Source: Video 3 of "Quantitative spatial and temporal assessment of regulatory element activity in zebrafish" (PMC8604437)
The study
The authors build zebrafish lines carrying, at one pre-defined genomic site, a single cassette with two enhancers, each driving its own fluorescent reporter, so that the activity of both can be compared live in the same embryo. Three copies of the chicken β-globin 5'HS4 insulator separate the two units.

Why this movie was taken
It compares two alleles of human SBE2, an enhancer controlling SHH expression in the developing forebrain. The wild-type (C) allele drives eGFP (green); the mutant (T) allele, carrying a point mutation found in a patient with holoprosencephaly, drives mCherry (red). The live embryo is anaesthetised, mounted in agarose, treated to prevent pigmentation and held at 28.5°C. Time-lapse imaging in this study used a spinning disk confocal. The four panels appear to be, left to right, eGFP, mCherry, their merge, and the merge over transmitted light (panels are not labelled). Images are 2 h apart, from 40 to 60 h post fertilisation (hpf, printed in each panel); each time point is repeated over many video frames. No scale bar is shown.

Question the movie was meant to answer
Where and when is each allele active in the same embryo, and do the two patterns differ?

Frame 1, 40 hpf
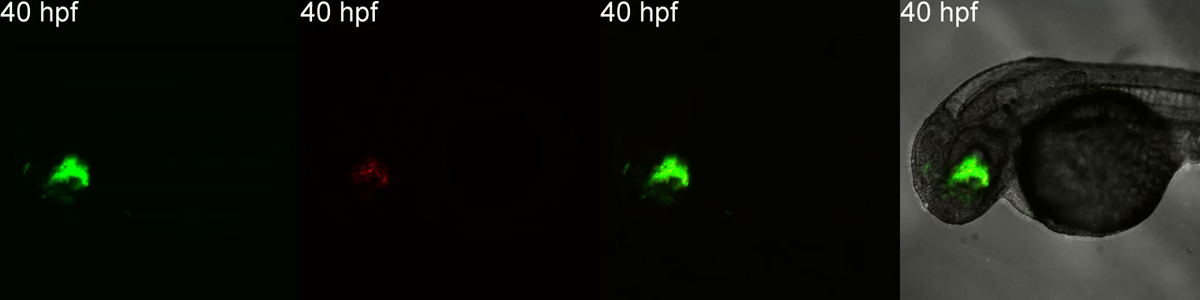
This embryo's ventral forebrain is carrying out a direct contest between two versions of one human SHH enhancer. Shh is a secreted signal that patterns the ventral brain, including the hypothalamus, and SBE2 is one of the distant DNA elements that switches its gene on there. Transcription factors bound to SBE2 activate the promoter beside it. In earlier zebrafish lines the holoprosencephaly C-to-T change disrupted a SIX3 site: the wild-type allele worked in rostral and caudal hypothalamus, while the mutant kept only the caudal part, whichever reporter it carried (PMC4452300). Here both alleles sit at one genomic site in the same cells, with insulators limiting cross-talk, so they meet the same factors; the reporters show enhancer output, not Shh itself.

At 40 hpf the wild-type allele is already strongly active: eGFP fills a compact domain that overlaps the eye in this side view but probably lies deeper, in the presumptive hypothalamus. Fainter eGFP cells lie rostral and ventral to it, while the midbrain, hindbrain and trunk are essentially silent. The mutant allele is not dead: dim mCherry spreads through most of the bright domain, with stronger streaks in its central band and caudal limb, and none is detectable in the fainter outlying cells. The mutation therefore seems to reduce or restrict activity, although different detection of the two proteins could alter the gap, and weak mCherry outside the core would be missed. Both proteins are stable, so their signal also records earlier transcription.

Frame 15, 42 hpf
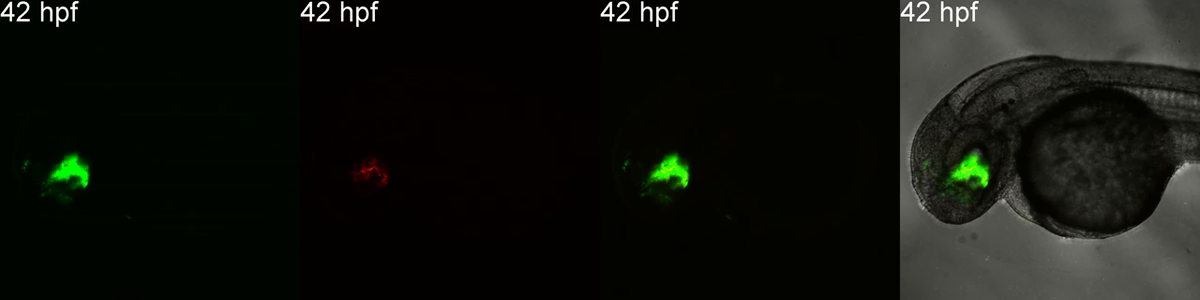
Both alleles' signals rise slightly together over these two hours, while their unequal relationship holds. The wild-type enhancer still marks the compact ventral forebrain domain with strong eGFP, about a tenth brighter in total than at 40 hpf, and the weaker rostral and ventral cells are essentially unchanged. The mutant allele gains by a similar fraction: mCherry brightens in the central band and inner rostral arm of that domain, but gains no territory of its own.

A matched rise could mean that both enhancers are still adding reporter under the same activators, or simply that the tissue has come into better focus; one step cannot separate these. The unchanged ratio argues against slow mCherry maturation as the main cause of the gap: mCherry's maturation half-time is about 50 minutes in yeast (PMC8938947), so a recent-onset delay should have begun to close. Weaker enhancer output from the mutant allele is more likely, probably through lost SIX3 binding. In earlier SBE2 lines the mutant's loss of rostral activity survived a reporter swap (PMC4452300), though brightness and detection could still set the apparent size of the gap here.

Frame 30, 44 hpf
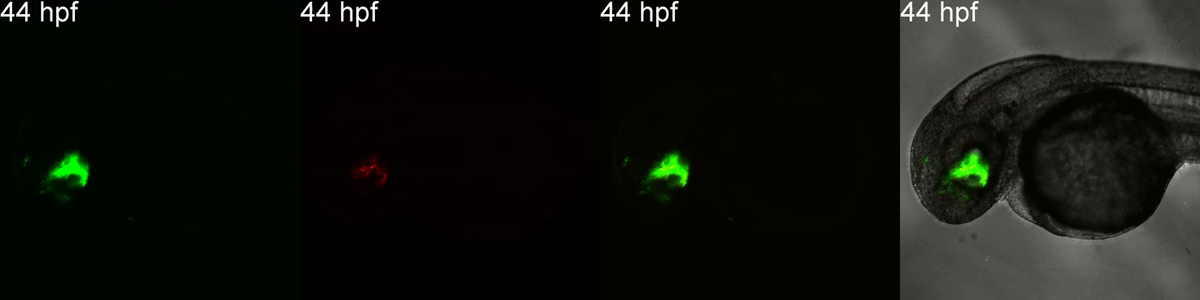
The wild-type enhancer keeps its core ventral forebrain domain strongly active, while its weaker outlying activity may be starting to ebb. The eGFP core holds its arched shape around a dimmer centre, but the rostral cells and the ventral patch beneath the core cover slightly less area than at 42 hpf, although their brightest cells have not dimmed. Cells at the edge of the domain probably have less of the activating factors, so their reporter would dilute or decay first if transcription eased. The change is slight, however, and small shifts in depth or bleaching could mimic it. So could the eye in front of the domain, which is starting to darken along its ventral and caudal sides. Part of the core is saturated, which could hide a similar loss there.

The mutant allele slips back to about its 40 hpf level. Its mCherry still lies within the wild-type domain, strongest in the central band and caudal limb. This continued nesting fits reduced output from a shared regulatory programme better than activity redirected to new cells.

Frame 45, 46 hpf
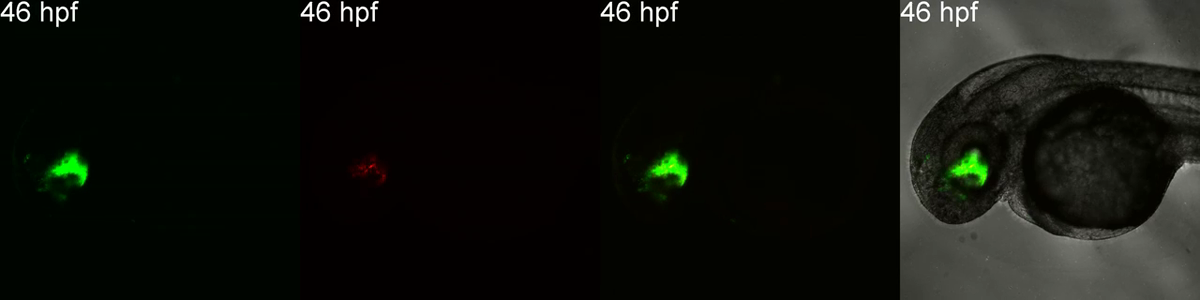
The wild-type enhancer still drives strong eGFP in the arched ventral forebrain core, while the rostral outlying cells continue to ebb slowly. These cells are fewer and fainter than at 44 hpf; the ventral patch, by contrast, has become more compact but is as bright as before. If the rostral cells have reduced transcription, stable eGFP is being diluted by division or slowly degraded. Outlying groups behaving differently makes a single cause, such as uniform bleaching, less likely.

The mutant allele also looks weaker: mCherry is about a tenth lower overall and its brighter area is smaller, though the spot in the central band overlapping eGFP is undimmed. Because mCherry is far from saturation, it could reveal a modest fall that the bright eGFP core would hide. Falling levels of shared activating factors could lower both alleles together, but bleaching, a deeper domain as the head grows, or the continuing darkening of the eye would do the same. Neither allele has gained territory, so the mutant pattern remains a weak subset of the wild-type one.

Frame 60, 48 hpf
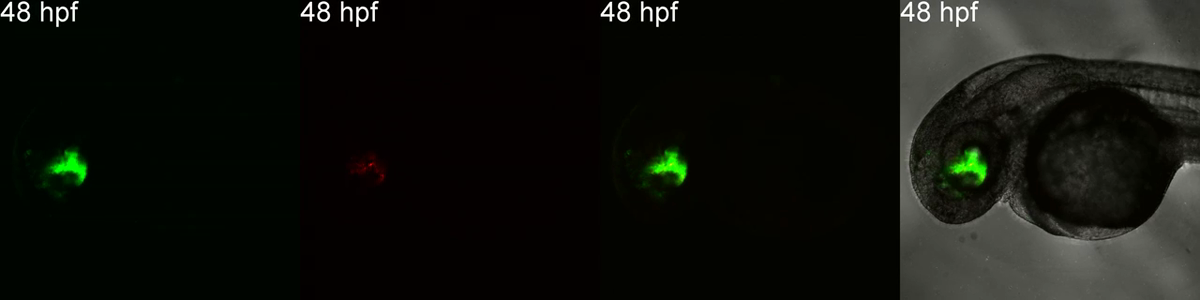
The wild-type enhancer's outlying activity drops clearly in this interval, and the core begins to yield too. The ventral patch loses nearly half its visible area and the rostral cells dim strongly, while the core eGFP keeps its arch but narrows at the dorsal arm and has fewer saturated points than at 46 hpf. Cells at the domain's edge have probably eased transcription and are losing stored eGFP slowly. Such a quick fall of a stable protein is also what an optical cause would give: the domain is sliding dorsally behind the eye, and the ventral retina that overlies the patch is now dark.

The mutant allele remains a weak subset, with mCherry falling by about a sixth, more than eGFP. Its most persistent overlap is still the spot in the central band, where activators may be most abundant and could partly offset lost SIX3 binding. A few mCherry-tinged spots also show at the core's rostral edge, probably because eGFP is too weak there to mask them, rather than because the mutant enhancer has gained territory. Bleaching or increasing depth could still explain the parallel fading.

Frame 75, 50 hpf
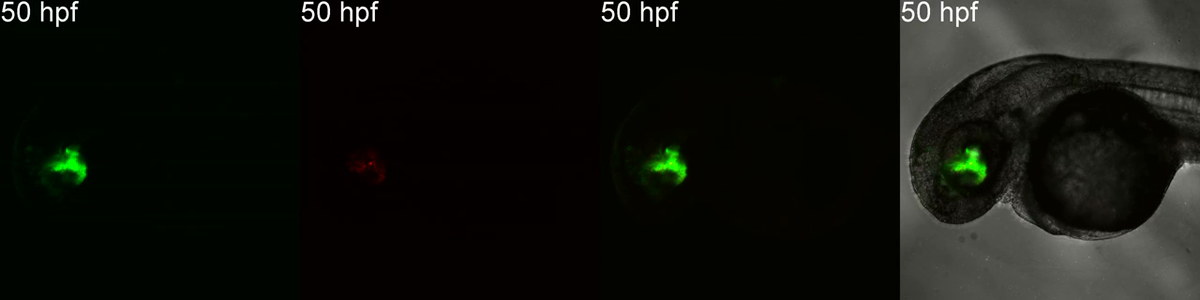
The wild-type enhancer's decline now reaches the core itself. eGFP falls by about a tenth, saturated tissue halves, the dorsal arm of the arch narrows and the caudal limb dims somewhat, though it stays bright; the rostral cells and the ventral patch are almost gone. One possibility is that some cells are changing progenitor state: in chick, TBX2-expressing posterior tuberal hypothalamic progenitors downregulate SHH (PMC9917434). This movie cannot test that. Bleaching, a deeper domain or the eye, now dark across its caudal and ventral sides in front of the forebrain, would also shrink the visible edge.

The mutant allele falls faster: mCherry drops by about a sixth and its brighter area by about a third, leaving the central spot still standing out but dimmer. Because eGFP was partly saturated, some of this difference may be display rather than biology. A few cells at the rostral-dorsal edge show as much mCherry as eGFP, far above the ratio elsewhere; they may retain mCherry made earlier, still support mutant-enhancer output, or be autofluorescent. The wild-type domain is contracting without the mutant gaining a clear territory, so the difference remains mainly one of strength.

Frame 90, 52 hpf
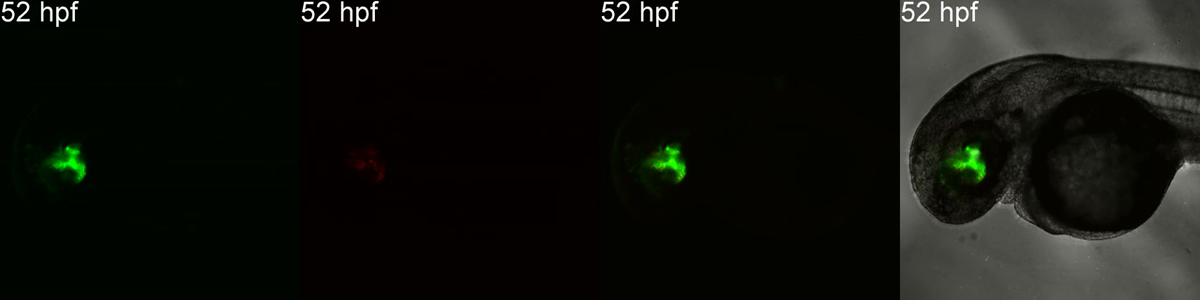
The wild-type enhancer's output appears to keep easing within the core as well as at its margin. The rostral arm of the eGFP domain has become thinner and more grainy, and the caudal limb is slightly narrower and uneven, while the junction dims less and the dorsal arm holds. The outlying rostral cells and ventral patch are now essentially lost from view. With almost none of the core saturated, differences between cells begin to show, probably because some are replenishing eGFP more slowly than others.

The mutant allele is weaker again: mCherry is faint and diffuse across the central band and caudal limb. The central spot that stood out at 50 hpf is still there at about half its brightness. mCherry usually persists for many hours, so halving in two hours is too fast for enhancer shutdown alone; the cells are more likely leaving the plane of focus, or being shaded by the darkening eye, as the domain slides dorsally behind it. The broader fading of both reporters still fits falling shared activators, but bleaching or increasing depth remains possible. Apart from a tiny mCherry-tinged rim at the rostral-dorsal edge, the mutant pattern stays nested within the wild-type one.

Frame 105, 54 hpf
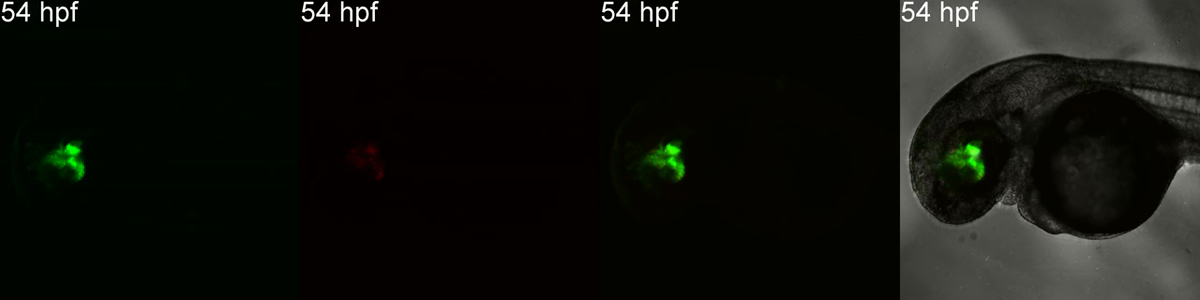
The pattern is now rearranging across the ventral forebrain rather than just fading. The rostral arm of the eGFP domain and the bridge beside it have dimmed into patchy tissue, and the ventral patch is gone, but the dorsal cluster has brightened. Uniform bleaching cannot produce a local gain. Rostral cells may have eased transcription while dorsal cells increased it, but the whole domain is also sliding dorsally relative to the eye, carrying the dorsal cluster level with the pupil and probably changing which cells are in focus. Light has an easier path through the lens than through the surrounding dark eye.

The mutant allele redistributes in the same way: mCherry's total hardly changes, but it falls in the central band, where the old spot fades again, and rises in the dorsal cluster, while the caudal limb holds. Both reporters fall in the rostral arm and their ratio there stays about the same, so the alleles are moving together. At the arm's dorsal edge a thin rim shows about as much mCherry as eGFP, clearer than before. Old mCherry, local mutant output or autofluorescence could each explain it.

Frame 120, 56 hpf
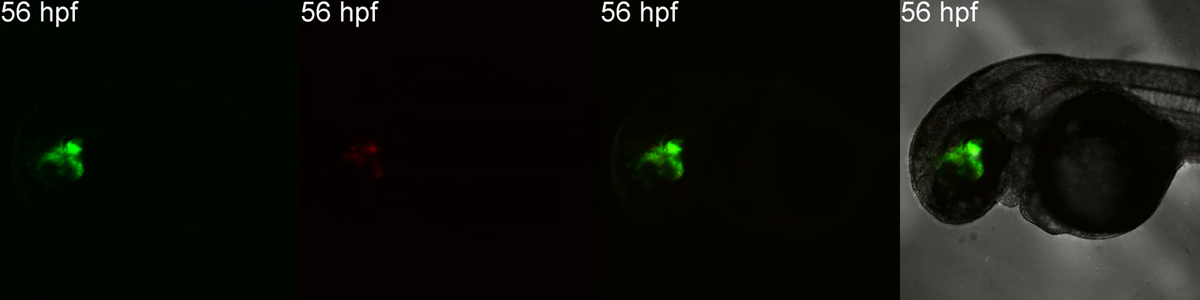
The ventral forebrain's signal continues to shift toward its dorsal and rostral parts. The rostral arm's eGFP is somewhat brighter and more sharply streaked than at 54 hpf and the dorsal cluster stays strong, while the bridge and caudal limb have dimmed. Renewed transcription could add eGFP within two hours, but the sharper texture suggests that these cells have also moved toward the focal plane, as the domain keeps sliding dorsally behind an eye that is now dark except at the lens.

The mutant allele reverses its decline: mCherry rises by about a sixth, most of it in the dorsal cluster, where its brightest point gains more than half, with a smaller gain in the rostral arm. The caudal limb weakens in both reporters. Because the mutant rises where the wild-type is strong or recovering, the alleles still look like strong and weak readers of the same cells. Apart from the thin rim along the arm's dorsal edge, where mCherry still about equals eGFP, the mutant has claimed no separate territory, so reduced strength remains the simplest reading of the mutation.

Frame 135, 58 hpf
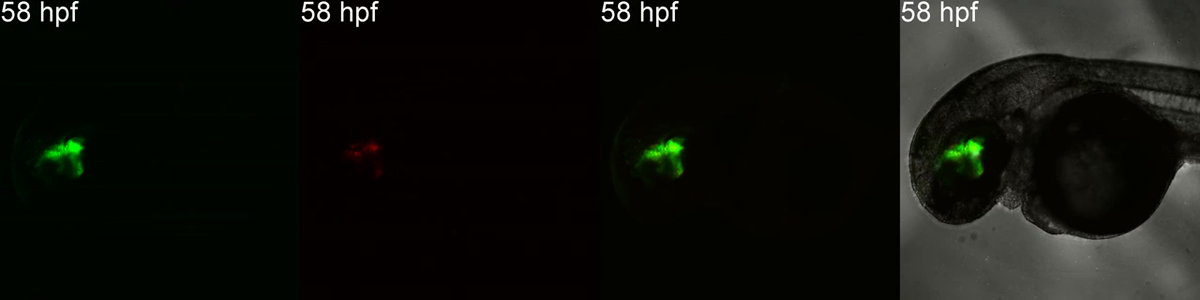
The rostral ventral forebrain shows stronger output from both alleles together, while the caudal limb continues to weaken. The rostral arm's eGFP has become a brighter, more continuous band joined to the dorsal cluster, and mCherry has sharpened along the same arm. The caudal limb is narrower and dimmer in eGFP. A shared rise in activators could lift both reporters, but these cells coming further into focus as the growing head changes shape is at least as likely, and a slight tilt could also carry the caudal cells out of focus.

This gain argues against cumulative bleaching as the main cause of the earlier fading, since bleached protein would not return in both reporters at once. The mutant allele is still much weaker overall. A thin rim along the rostral arm's dorsal edge again shows about as much mCherry as eGFP, as it has since 54 hpf. The two channels align well elsewhere, so a simple offset does not explain it. Cells retaining older mCherry, mutant output with little wild-type output, or autofluorescence remain possible; it is too small to call new mutant territory.

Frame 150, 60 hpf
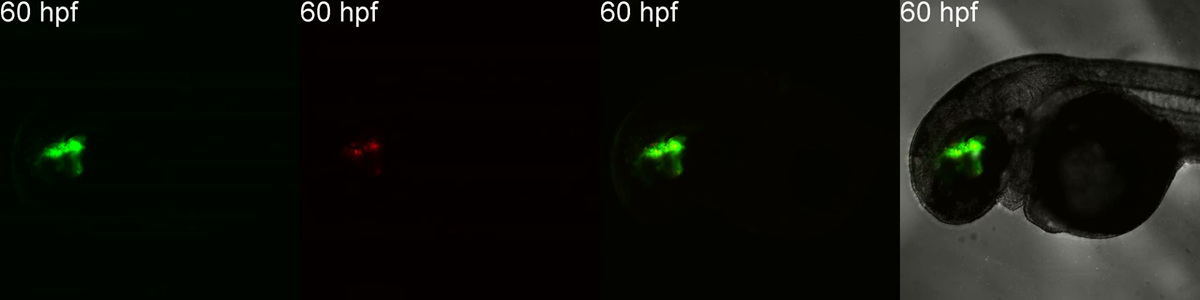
The ventral forebrain ends the movie with both alleles' output concentrated in the same places: the rostral arm and the dorsal cluster. The wild-type enhancer's eGFP now joins these into one bright bar, while the caudal limb has dimmed again. The mutant allele rises faster than the wild-type here: mCherry gains about a quarter, mostly in compact spots within the arm and cluster, while eGFP gains only a few percent. In the caudal limb mCherry is faint but persists at the tip, in about the same proportion to eGFP as before. Because the alleles share one site and the same nuclei, local changes in common activators could raise or lower both together. A tilt of the growing head through the focal plane would also couple them, so regulation is not proven.

The faster mCherry gain could mean that the mutant is catching up a little in these cells. It could equally arise because the brightest eGFP is saturating again, or because the dark eye absorbs and scatters eGFP's shorter-wavelength light more. The mutant's signal stays much weaker and almost entirely within the wild-type domain, favouring reduced output, probably from lost SIX3 binding, over a new pattern. The fluorescence gap alone cannot give the exact fold difference.

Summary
SBE2 is a long-distance switch for SHH: factors bound to it activate the promoter beside it. In earlier zebrafish lines the holoprosencephaly change disrupted SIX3 binding; the mutant kept caudal but lost rostral hypothalamic activity, and Six3 knockdown shrank the wild-type pattern to match it (PMC4452300). Here both alleles meet the same factors in the same nuclei. At 40 hpf the wild-type allele fills a compact domain, probably hypothalamus, with strong eGFP, while the mutant gives dim mCherry through most of it, brightest centrally and caudally. Both rise slightly at 42 hpf. From 44 to 52 hpf the outlying cells disappear and the core shrinks, with mCherry falling faster than displayed eGFP. At 54 hpf the pattern begins to shift: both reporters gain in the dorsal cluster, then from 56 hpf in the rostral arm, as the caudal limb dims. By 60 hpf eGFP forms a bar and mCherry has regained most of its 40 hpf level. Cells may have changed their activators regionally, but the domain also slides dorsally behind a darkening eye, so focus and shading remain strong alternatives. Stable reporters also delay any view of transcription falling.

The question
The movie answers this partly. Both alleles are active from 40 to 60 hpf in overlapping parts of the ventral forebrain. They differ mainly in apparent strength: mCherry is much weaker throughout and undetectable in the faint outlying cells, where a weak signal would be missed anyway. Where eGFP is unsaturated, the mutant-to-wild-type ratio is similar in the rostral arm and caudal limb, so this view shows no clear rostral-specific loss, though it cannot place those parts firmly in the hypothalamus. The mutant has no convincing territory of its own beyond a tiny rim. Onset is not shown, because both are already on at 40 hpf. One embryo, different fluorophores and a partly saturated eGFP core prevent a fold estimate. This movie has no reporter swap, but in the earlier SBE2 lines the loss survived one (PMC4452300).

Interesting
1. Both alleles' signals shift together from the caudal limb and central band to the dorsal cluster and rostral arm (52 to 60 hpf). This could mean activators change regionally, or that the head tilts. That the shift happened is fairly certain; that it is regulatory is low confidence. In the companion two-enhancer movie, SBE2 eGFP falls through 54 to 69 hpf with no such rebound, so the gain here may be specific to this view. Imaging full-depth stacks with a constant nuclear marker, and probing nascent reporter RNA, would separate these.

2. The mutant-to-wild-type signal ratio falls to its lowest at 52 hpf, then rises by more than half by 60 hpf, and a thin rim along the rostral arm's dorsal edge shows about equal mCherry and eGFP. Some cells may compensate for the mutation through partner factors, but saturation, autofluorescence, or stronger loss of eGFP light through the dark eye could create this. Confidence is low. Swapping reporters in this line, measuring unsaturated single-cell ratios with Six3 staining, and altering Six3 dose would test it.

3. The eye overlying the domain darkens from about 44 hpf, ventrally and caudally first, and is dark apart from the lens by 56 hpf, perhaps from residual pigment or denser retina. The outlying ventral signal disappears during the same hours, and the brightest late signal lies near the lens. Shading could therefore mimic falling enhancer output. The darkening is clear, its effect uncertain, since the bar still shines through the dark eye. Dorsal or ventral imaging, or fish without retinal pigment such as crystal mutants (PMC4933947), would test it.

